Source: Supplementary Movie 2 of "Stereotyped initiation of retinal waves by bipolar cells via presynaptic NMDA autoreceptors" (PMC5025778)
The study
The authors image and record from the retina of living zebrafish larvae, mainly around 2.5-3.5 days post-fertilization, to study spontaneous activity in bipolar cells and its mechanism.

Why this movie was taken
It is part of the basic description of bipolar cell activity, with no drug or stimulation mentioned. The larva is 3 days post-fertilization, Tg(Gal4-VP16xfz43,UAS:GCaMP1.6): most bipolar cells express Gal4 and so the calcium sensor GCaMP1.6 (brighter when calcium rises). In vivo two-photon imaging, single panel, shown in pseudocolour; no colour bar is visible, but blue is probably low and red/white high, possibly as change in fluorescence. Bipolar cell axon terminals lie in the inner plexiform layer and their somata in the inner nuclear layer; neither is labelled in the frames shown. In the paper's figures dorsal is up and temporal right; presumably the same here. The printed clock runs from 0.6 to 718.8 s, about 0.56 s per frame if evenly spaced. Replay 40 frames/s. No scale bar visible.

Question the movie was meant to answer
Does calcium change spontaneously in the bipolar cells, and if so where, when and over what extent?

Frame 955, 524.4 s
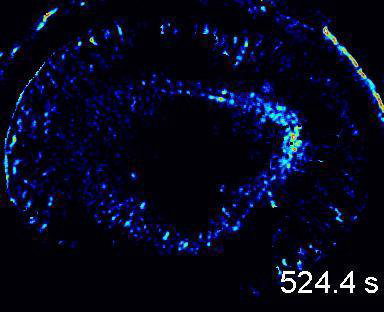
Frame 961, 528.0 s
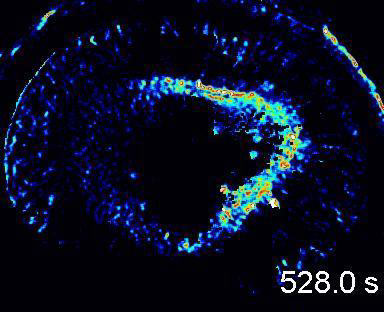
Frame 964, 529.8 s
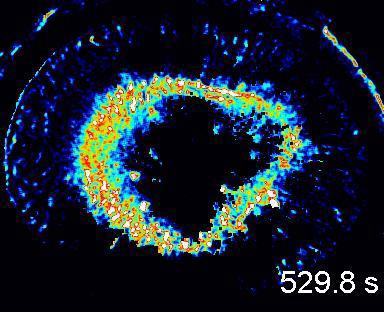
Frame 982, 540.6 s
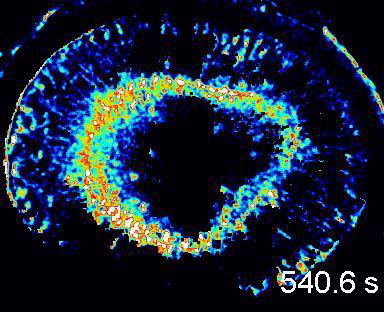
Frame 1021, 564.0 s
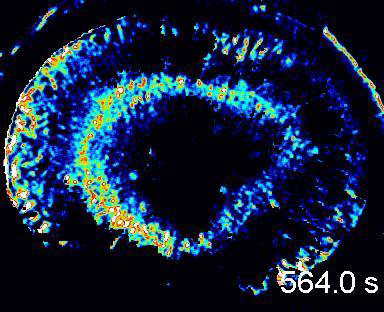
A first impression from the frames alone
One nearly retina-wide event leaves the terminals in a long calcium plateau that then switches off almost together. Seen: after the fourth wave closes the ring at 529.8 s, every region keeps part of its signal for roughly 80-95 s, whereas the first three waves cleared each region within seconds to about 20 s. The decline is slow, then speeds up over about 610-625 s in widely separated regions. Established: passive calcium clearance normally slows as calcium falls. Inference: the retina may enter a second, metastable state in which a shared drive (glutamate build-up, raised extracellular potassium or coupling) keeps terminals depolarized until the drive collapses. A spreading-depression-like or seizure-like event would also predict tissue swelling, which could explain the simultaneous change of focal plane, and later suppression of activity. With one example, a pathological or laser-induced event, or an unreported light stimulus, cannot be excluded.

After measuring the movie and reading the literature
A retina-wide calcium wave that lingers, then stops
In one 3-day-old zebrafish eye, one calcium wave out of four filled the whole ring of bipolar-cell terminals and took about 80-90 seconds to clear instead of roughly 10-25, ending with a fast drop in most of the ring; the paper already plots this event but, in the passages read, does not comment on how it ends.

The cause of this event was not tested by anyone: there is no voltage, glutamate, potassium or drug measurement during it, and it is one wave in one larva. What follows separates what is seen from what is inferred.

Bipolar cells in the 3-day zebrafish retina produce spontaneous calcium waves that start in axon terminals, usually temporally. Here three partial dorsotemporal waves are followed by one that fills the ring. That one does linger. All sectors reach half-rise by 528.0-529.8 s, and all 12 stay above a tenth of peak for 81-92 s. Measured alike, at a fifth of peak in the temporal to dorsal sectors, it lasts 70-83 s against 11-22 s for the earlier waves and 20-25 s for Movie 1 waves. Nasal terminals decline from 0.63 at 531.6 s to a shoulder of 0.38 at 600 s, then collapse with time constants of 4-9 s. Half-fall comes at 609-618 s, nasal last.

The first reader's picture needs narrowing. Steepening is seen in 10 of 12 sectors; the dorsotemporal pair declines almost steadily. Four of 12 sectors have an ordinary width at half peak, 14-25 s, with only a low shoulder after it. Dimmer sectors tend to fall earlier, though nasal pixels of every brightness fall together, and the authors' own trace shows the same drop.

Movie 1 is the useful comparison. Its three global waves in another larva also hold and end steeply, over 4-7 s around the ring, but none is long: half-widths average 14-18 s. Two results weaken any claim of a retina-wide switch. There, offsets follow onsets place by place (r 0.57-0.90), as a local lifetime would give. And the fall here, 11-18 s, is slower than the usual 5-9 s.

The simplest reading is a long member of the known wave class, plausibly sustained by the glutamate and L-type channel loop the paper documents. Recorded giant depolarizations last at most about 24 s, so sustained depolarization is unproven, and indicator saturation remains possible. Swelling and later suppression are weak: the image was already drifting, and the apparent quiet, 26 transients before and none after, is confounded by clipping.

The source paper plots this exact event in Supplementary Fig. 2b, including shoulder, fall and the bump I measured at about 638-640 s. Its plots include waves to about 70 s. What is left as new is only a measurement of the ending. The finding is real, already in print, and of modest interest.

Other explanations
1. Seizure-like or spreading-depression-like event, perhaps laser-favoured. About 17%. For: largest event, long, image change, apparent quiet. Against: drift began before it, quiet is confounded by clipping, nasal terminals were recruited within 1.8 s, fast rather than slow. Untested: voltage, potassium, laser power.
2. Indicator saturation or slow clearance after a large load, without continuing entry. About 12%. A saturated indicator can give a plateau followed by faster fall. For: the slower final fall. Against: a decline then a shoulder rather than a flat top, and a late fall in temporal sectors whose level was only about 0.1. Per-terminal saturation is not excluded, since dF/F is relative.
3. Movement or focus change making the plateau or off-step. About 5%. Against: terminals and outer retina have different time courses, rigid shift at most 0.3 px. It may contribute to outer-retina signal. No calcium-independent marker, so not fully testable.
4. Unreported light or stimulus. About 5%. Against: onset travels from the temporal side over about 5 s; none described. A stimulus at offset is not excluded.
5. Display artefact. About 1%: no identical consecutive kept frames, and the authors' plotted trace, not clipped at zero, has the same shape.

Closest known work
Nearest: PMC5025778 (source; opened). Same event, already plotted in Supplementary Fig. 2b. Left as new: only the measurement of how it ends (half-fall spread 9 s over 12 sectors, steepening in 10 of 12) and the comparison with Movie 1.
PMC4566075 (opened at passages): mouse waves and Muller-glia calcium limited by glutamate uptake; glial transients about 3-5 s; no 80-90 s terminal event in the passages read.
PMC4861735 (opened at passages): review of glutamatergic waves; uptake shapes glutamate spread; no prolonged ending in the passages read.
PMC3812233 (opened, but the passages returned were references only; abstract): bipolar-origin waves in disinhibited adult mouse retina; duration not checked.
PMC6424556 (opened at passages): long drug-induced ictal-like calcium events in zebrafish brain, duration tracking the electrical event; parallel only.

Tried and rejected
Display floor or colour nonlinearity as sole cause of the fast fall: rejected by nasal brightness bands and the published trace, although between sectors dimmer ones fall earlier. Repeated frames: none. Inner versus outer nasal IPL: fall together, 616.2-618.0 s. Same final kinetics as ordinary waves: came out against, 11-18 s versus mostly 5-9 s. Shared collapse versus local lifetime: not separable; Movie 1 offsets follow onsets. Post-event suppression: 26 to 0 transients in sector 330, not conclusive because of clipping and image change. Swelling: no clean measure. Searches gave no matching report; this negative is limited to open-access titles and abstracts.

